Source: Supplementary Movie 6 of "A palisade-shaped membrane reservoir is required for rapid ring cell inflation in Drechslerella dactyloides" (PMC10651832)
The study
The authors work on Drechslerella dactyloides, a fungus that makes constricting rings to trap nematodes. Each ring has three ring cells around an open lumen, carried on two stalk cells; in a working wild-type trap the ring cells can swell inwards within 0.1-1 s when touched by a passing nematode. They ask where the membrane for this swelling comes from, using microscopy, inhibitors and gene deletions.

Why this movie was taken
It is one of three matched films (wild type, deletion mutant, complemented strain) testing the gene DdSnc1, which encodes a v-SNARE, a vesicle protein used in membrane fusion. This one shows the deletion mutant ΔDdSnc1 with a live nematode (the study uses Caenorhabditis elegans). It is a single-panel transmitted-light view of hyphae, rings and worm; no fluorescent marker is described. No clock, frame interval or scale bar is seen in the frames supplied; the related still figure has a 10 µm scale bar.

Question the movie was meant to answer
What do a ring of the DdSnc1 deletion mutant and a nematode do when they meet?

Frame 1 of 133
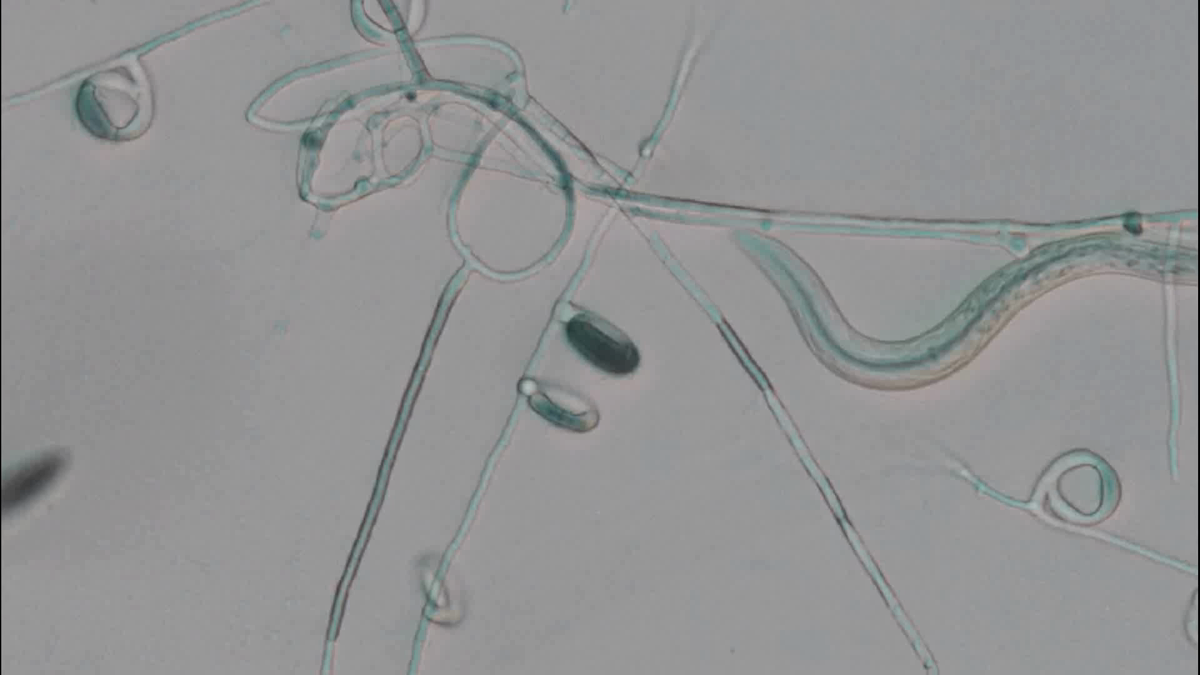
The deletion mutant has built traps, and a nematode is moving among them; no ring visibly holds it yet. On the thin hyphae, the ring beside the lower hypha and the one at the far upper edge of the network still have open lumens, so their cells have not swollen shut. The paired oval bodies along the central hypha are probably rings seen nearly edge-on, so their lumens are harder to judge. The much wider loops nearby look like curved or fused hyphae rather than three-celled traps. Ring assembly therefore does not strictly require DdSnc1.

In a working trap, a worm rubbing the inner face triggers ring cells to take up water and balloon inwards within a second, gripping the body. Lipid bilayers stretch only a few percent before tearing, so such swelling needs extra plasma membrane, from stored vesicles or from folded surface. A v-SNARE such as DdSnc1 would pair with SNAREs on the plasma membrane to fuse vesicles there; without it, triggering might still occur while expansion falls short.

The worm's smooth, unpinched bend suggests it is unrestrained, its tapered end lying by a hypha. The test begins only when it enters a lumen.

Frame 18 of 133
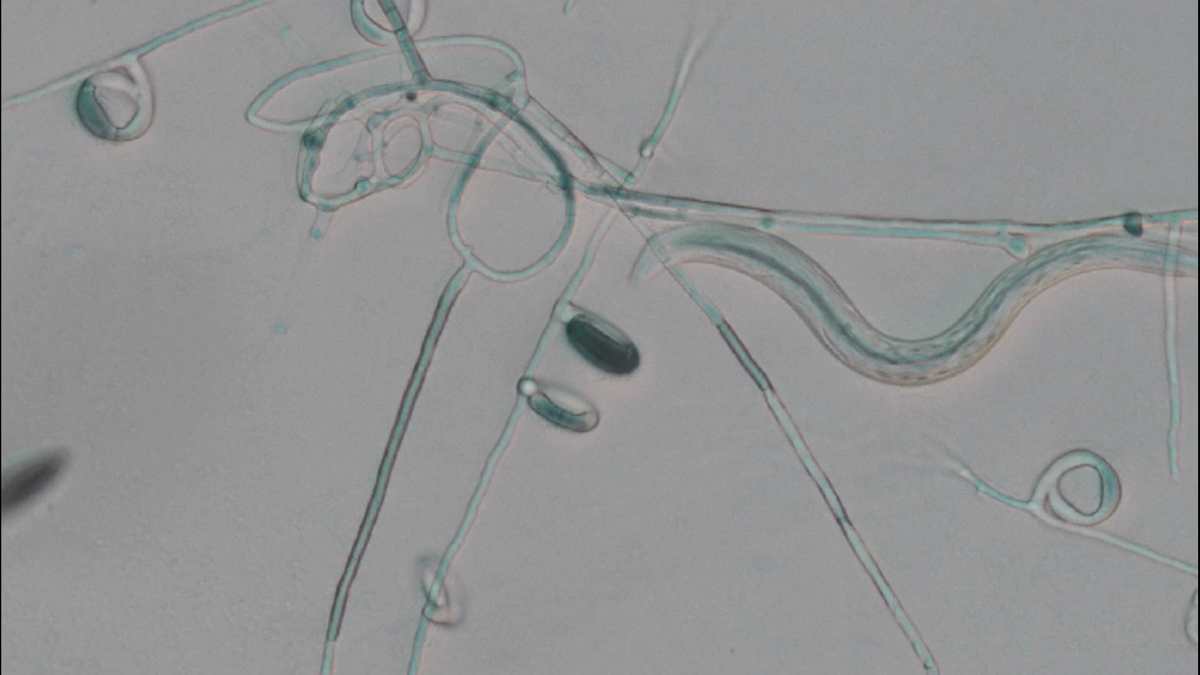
The nematode is crawling freely toward the rings on the central hypha, and no trap has been challenged yet. Its tapered end advances beside the long hypha, then curves away and reaches the oblique hypha, while the main body bend stays almost in place. That is the mark of undulatory crawling: alternating dorsal and ventral muscle contractions pass along the body, so each segment slides through roughly the same curve as the one ahead. The leading end is probably the head, since the granular, intestine-like contents lie farther back, but no pharyngeal bulb is clear enough to settle it.

The body shows no local constriction or snag as it slides past these hyphae, so they are not holding it. The visible ring cells keep their shape and the open lumens stay open, as expected without a worm inside. This says nothing yet about whether loss of DdSnc1 impairs triggering or swelling.

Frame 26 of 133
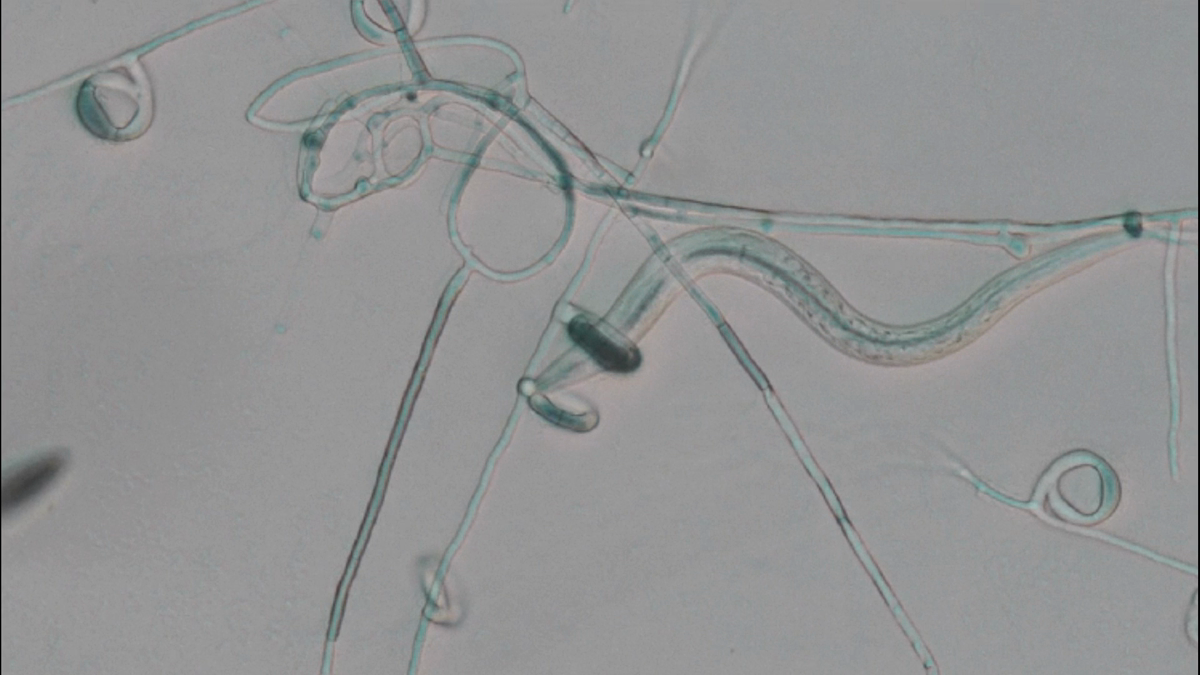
The nematode has now pushed its head into the upper of the paired edge-on rings on the central hypha, so a mutant trap is probably being challenged for the first time. Its front end first crept up to the ring, then advanced quickly: the narrow tip now shows beyond the ring, near the base of the second trap, with the wider body still behind. The rear also moved forward, tapering near the dark node on the long hypha, which supports the leading end being the head. So much advance in so few frames could be a lunge or a gap in recording.

The entered ring does respond, but not by swelling. Its dark near wall, seen almost edge-on, narrows by about a sixth as the head arrives while its length holds. The worm is most simply tilting a flexible trap; inflating cells should thicken instead. The lower ring has not changed yet.

The narrower body beyond the ring could be the natural taper of the head, so it does not prove constriction. Passage over or under the ring is not excluded. Whether the ring cells have received a sufficient stimulus, or can expand without DdSnc1-mediated fusion, remains open.

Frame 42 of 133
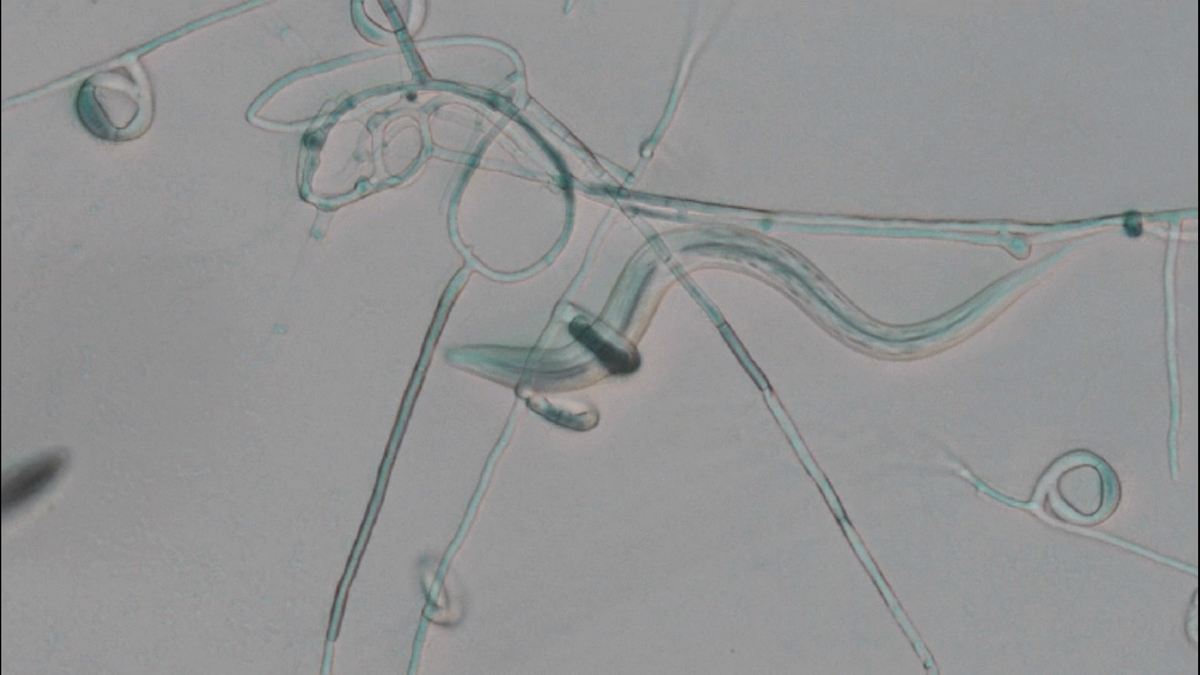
The nematode keeps sliding forward through the upper ring, and the ring still has not stopped it. The head creeps past the base of the second trap, then advances faster across the central hypha, bending sharply as it leaves the ring. The rear draws away from the dark node and now shows a long, thin taper, strengthening the case that the tail trails.

A wider part of the body now spans the ring without a visible waist. The ring's dark wall goes on narrowing, to about two thirds of its resting width, with no change in length; the thickening body is probably forcing the trap to tilt further. The lower ring, bypassed rather than entered, now begins to tilt as the body pushes past its base.

If the worm is inside the lumen, its cuticle has probably been rubbing the inner face. No closure yet says little, however: the 0.1-1 s of wild type is the swelling itself, and in the matched wild-type film the worm lies in the ring for about 110 frames before its cells swell. Failed triggering and poor vesicle fusion would both look like this.

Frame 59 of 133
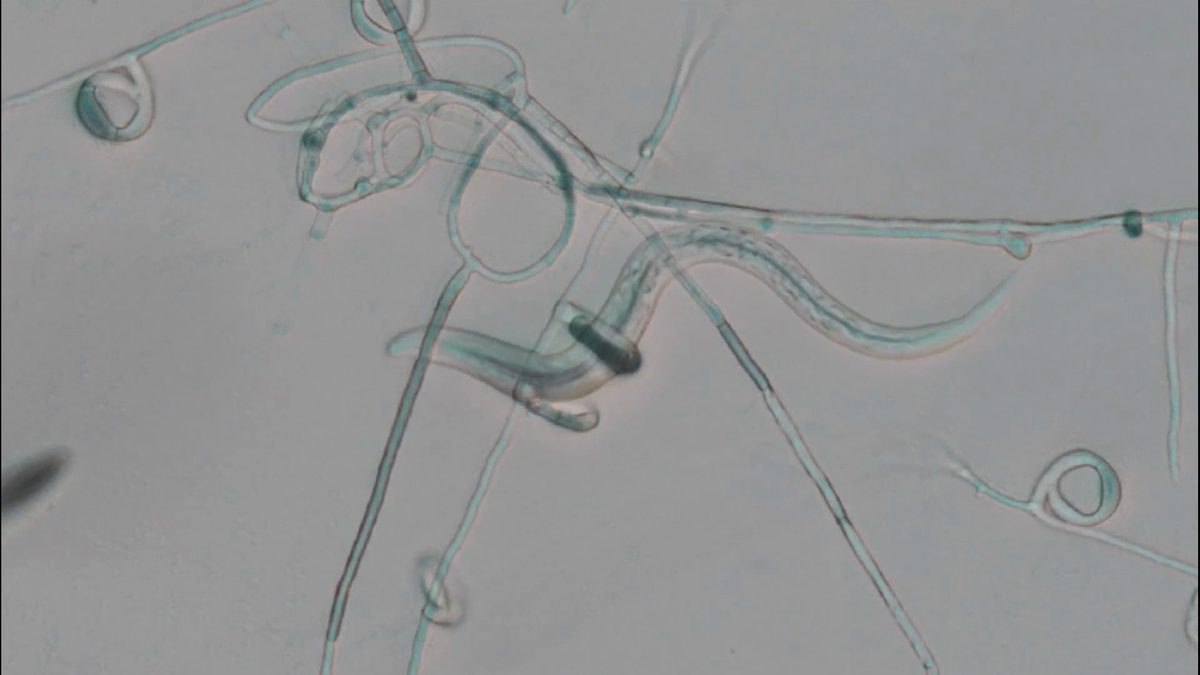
The nematode is still working its way through the upper ring, and the mutant trap has not gripped it. Progress is uneven: the head at first mostly swings from side to side with little advance, then pushes on across the next long hypha. Meanwhile the tail draws steadily forward, so the rear is following the head and is not pinned behind the ring. The slow phase could reflect friction in a snug lumen, or simply a pause in locomotion; neither requires ring-cell swelling.

The ring holds the narrowed, tilted look it took on as the wider body entered, and its width now stays steady. The body enters and leaves it without a clear waist. Granular contents, probably intestine, stand out more behind the ring, but a focus change or body roll could explain this, so it is not evidence of squeezing.

The steady ring gives no sign of inflation, partial or complete. That would fit impaired expansion without DdSnc1-mediated membrane delivery. It would equally fit a trigger not yet reached, or a ring too young to respond: in *D. dactyloides*, new rings need several hours of maturation before they can inflate [PMC9769606].

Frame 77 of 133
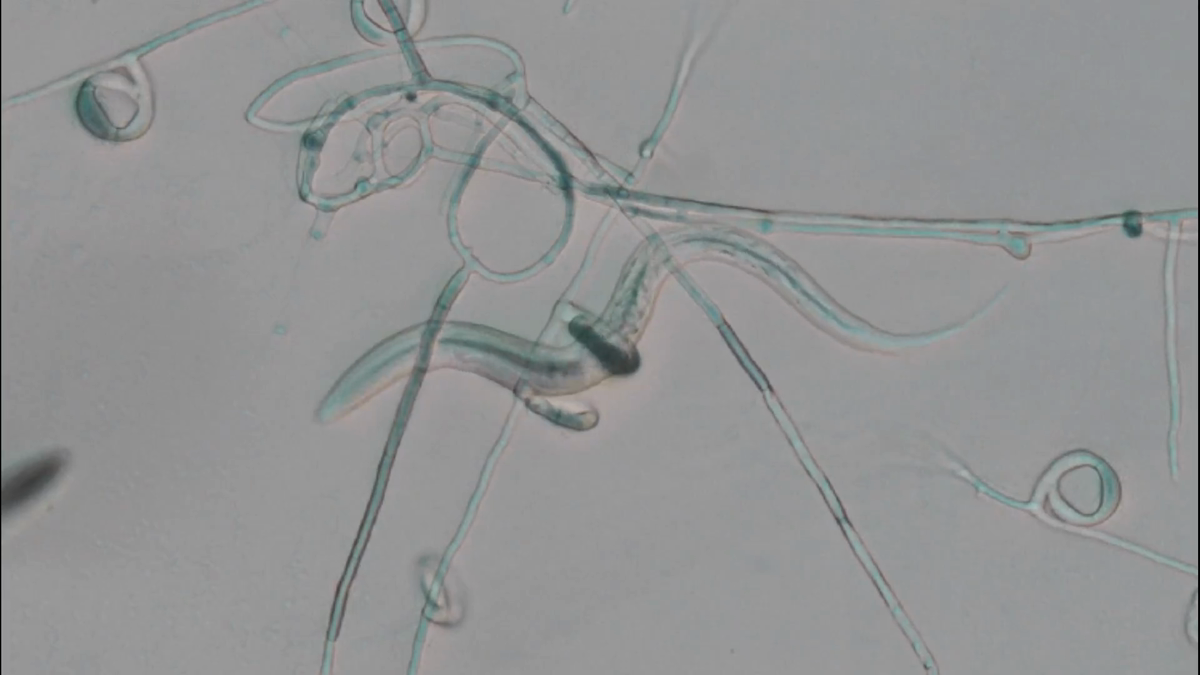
The nematode is pulling more of its body through the upper ring, and the mutant trap still does not stop it. After a brief stall the head straightens, pushes past the long hypha, then bends to the other side as it advances. The thin tail follows, so propulsive bending is still carrying the whole body forward.

A dark spot has emerged just ahead of the ring. It may be the grinder in the rear pharyngeal bulb, with granular intestine following behind; if so, the pharynx has largely passed through and the leading end is indeed the head. The granules crowd up to the ring, but without a lasting waist this more likely reflects that anatomical boundary than squeezing.

The face-on rings nearby have lumens about as wide as this body, so rubbing is hard to avoid if the worm is inside. The ring's unchanged outline therefore fits failed or very weak inflation without DdSnc1, although a trigger defect remains possible.

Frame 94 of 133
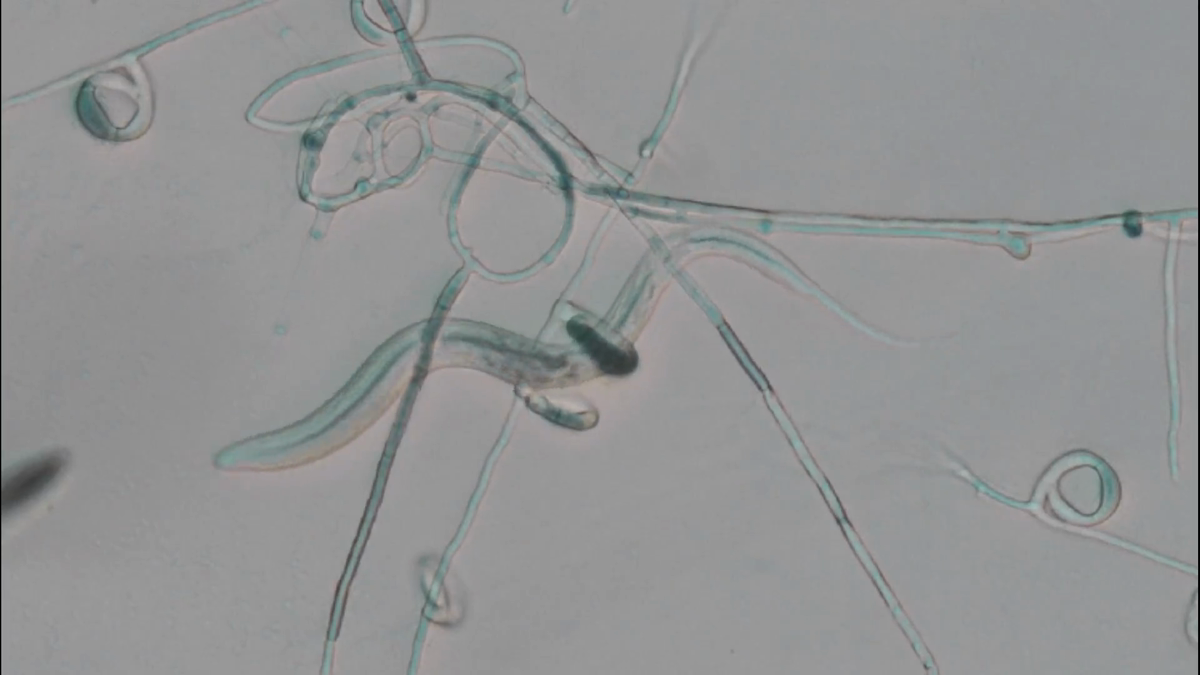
The nematode has now drawn roughly half its length through the upper ring, and the mutant trap still does not hold it. The head swings from one side to the other as it pushes well beyond the long hypha, and the thin tail follows along the same curved track.

Material is also moving past the ring: the granular zone, probably intestine, that was crowded behind it now lies partly in front, and the stretch behind looks clearer and slimmer. The thickest part of the body has therefore probably reached or passed the ring, likely the tightest contact so far. The abrupt width change across the ring is best explained by taper toward the tail, since a real grip should have stopped this flow. The dark midline spot that may be the grinder can no longer be picked out; at its distance from the head tip it should now lie about where the body crosses the long hypha.

The ring's dark wall, held narrow until now, begins to widen slowly as the slimmer body arrives. That looks like a bent trap starting to spring back: inflation should come abruptly and tighten around the body. No swelling is seen, whether from poor membrane supply, a missed trigger or an immature ring.

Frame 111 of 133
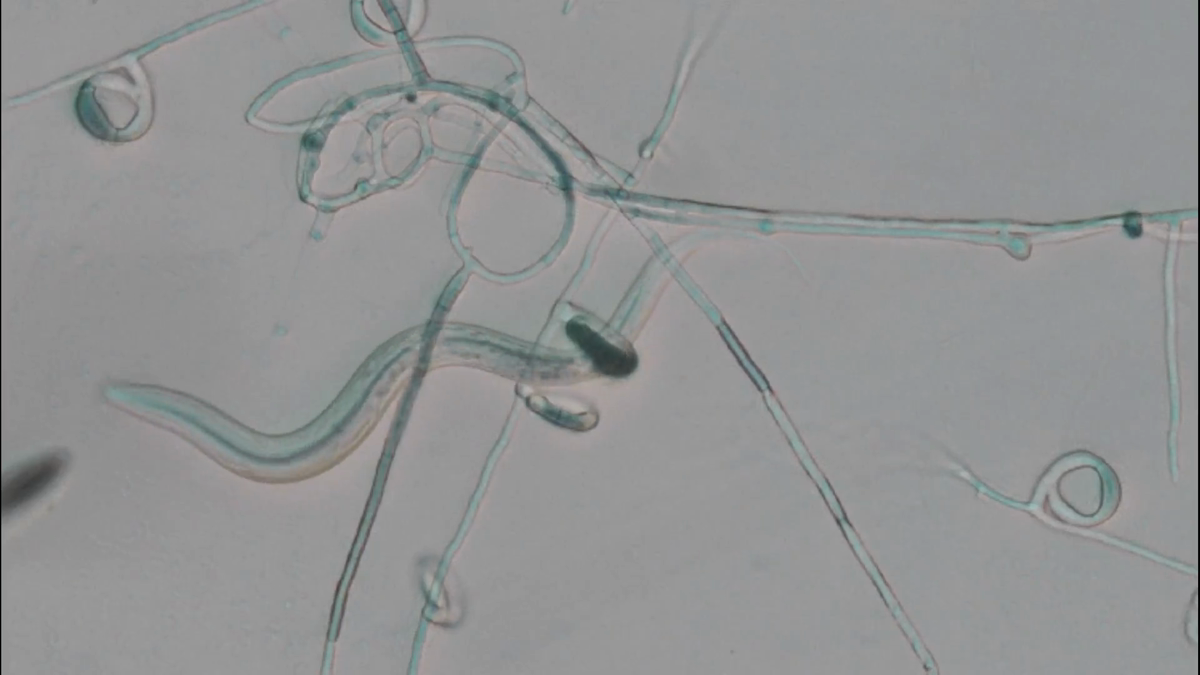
The nematode has drawn most of its body through the upper ring, and the mutant trap is close to losing it. After a brief pause, with the head swinging slightly, the worm advances steadily and bends its head the opposite way. The tail shortens behind the ring at the same time, so propulsion still reaches the rear and nothing is pinned.

The granular zone, probably intestine, has moved farther ahead and now spreads past the next long hypha. The stretch behind the ring is slim and clear, as expected near the tail. The widest part has therefore probably passed, and it emerges smooth, with no lasting dent from squeezing.

The ring goes on widening gradually toward its resting shape as the load on it falls, without any sudden bulge. In the complemented film the ring cells swell when the front of the granular gut reaches them; here that region passed long ago, so this ring has missed a challenge that closed a working trap. Passage alone does not prove a DdSnc1 defect, since the authors also filmed a worm escaping from an immature ring. It fits poor membrane supply but cannot separate it from failed triggering.

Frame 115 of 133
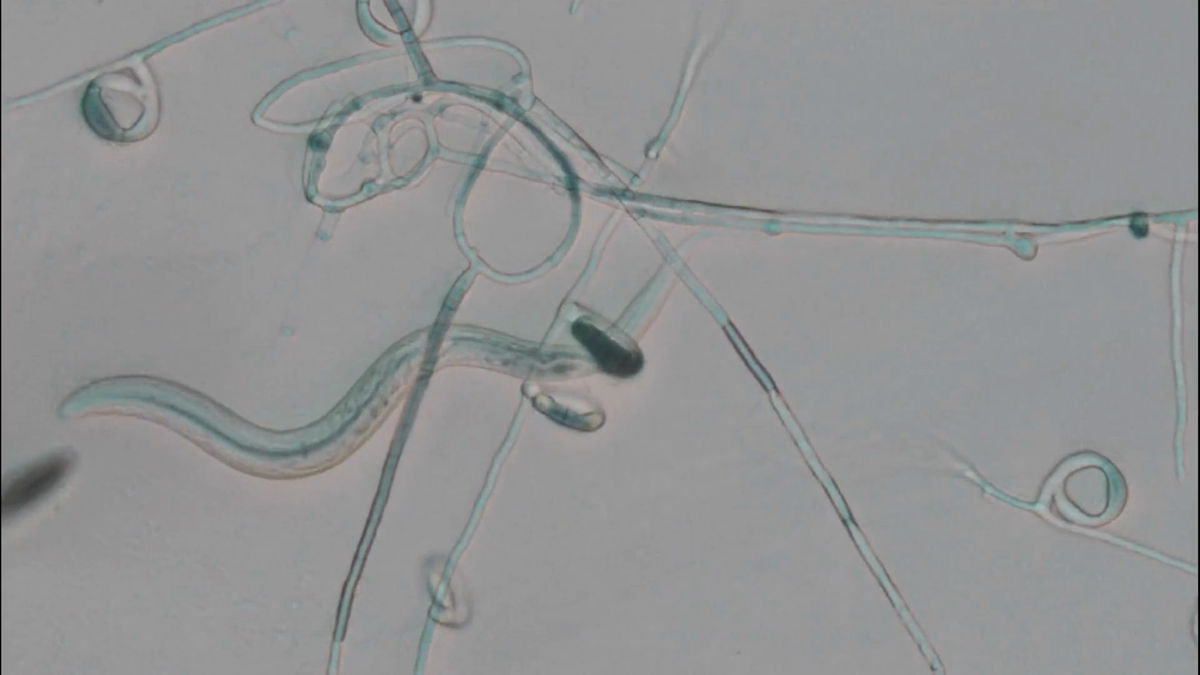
The nematode is still pulling its rear end through the upper ring, and the mutant trap does not stop it. The worm looks still at first, then jumps forward by about one body width within two frames while its head bend reverses, and slows again. The body behind the ring shortens too, so the rear is following and not being held. The background hyphae shift slightly in the same frames, so the plate or camera was moving and time may be missing; the jump is not good evidence of friction giving way.

A dark granular patch emerges just ahead of the ring, probably posterior gut contents, although body roll may make it more conspicuous. The body there is slimmer, which fits the taper toward the tail. Farther ahead, a dark midline spot shows again at about the same distance from the head tip as the earlier one, which strengthens its reading as the grinder and the leading end as the head.

The ring stays intact and a little wider than before, with no bulging of single cells. It is still recovering from its tilt. This again fits failed expansion without DdSnc1, without excluding a failed trigger or an immature ring.

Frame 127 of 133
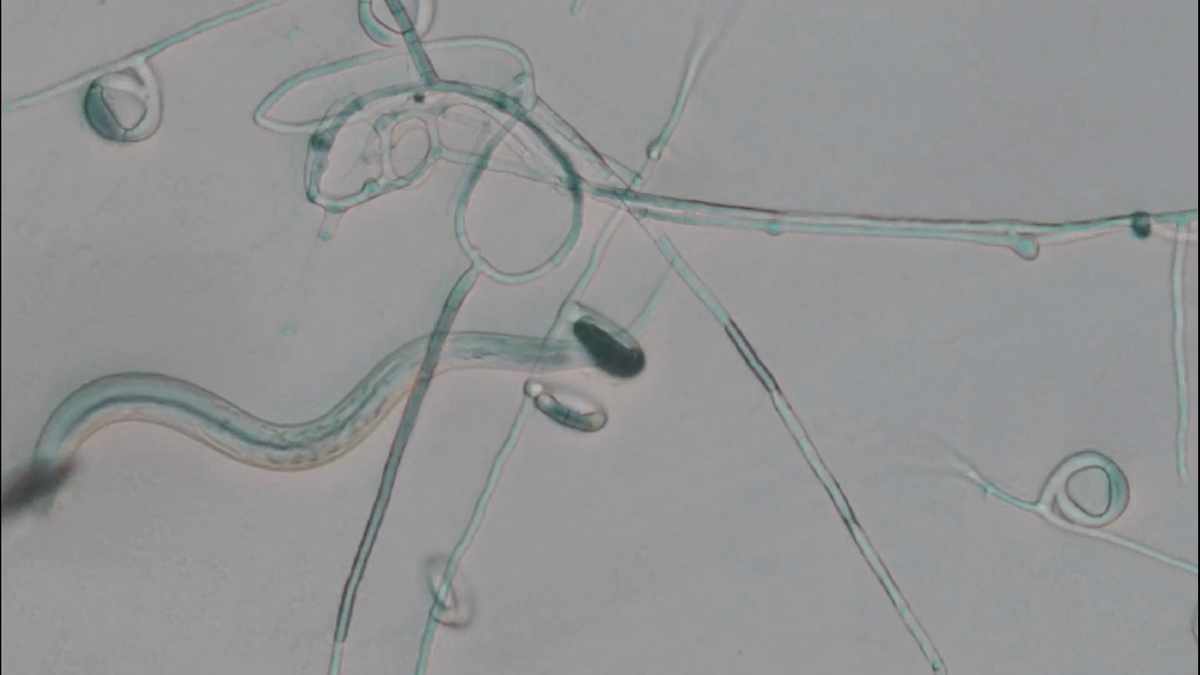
The nematode is now drawing its tail into the upper ring, so the mutant trap has only the last, thinnest part of the body left to catch. The worm advances smoothly this time: its head curves over and passes across a dark, unfocused object, possibly another ring seen edge-on, while the bends behind keep nearly the same track. The tail slides in as the head moves out, leaving only a fine spike behind the ring, so force from the body-wall muscles still moves the whole animal.

The dark granular patch just ahead of the ring has moved on or faded, leaving a clearer body there. That suits a passing gut region better than tissue squeezed in place. The sharp step from body to spike is probably the natural whip-like tail taper.

The ring's dark wall has broadened almost to its resting width. This is not late swelling: it is slow, it follows the thinning of the worm, and it only restores the shape the ring had when empty. A tail this slim probably presses on the ring cells only weakly, so continued quiet now adds little about DdSnc1; the stronger evidence remains the earlier passage of the widest part.

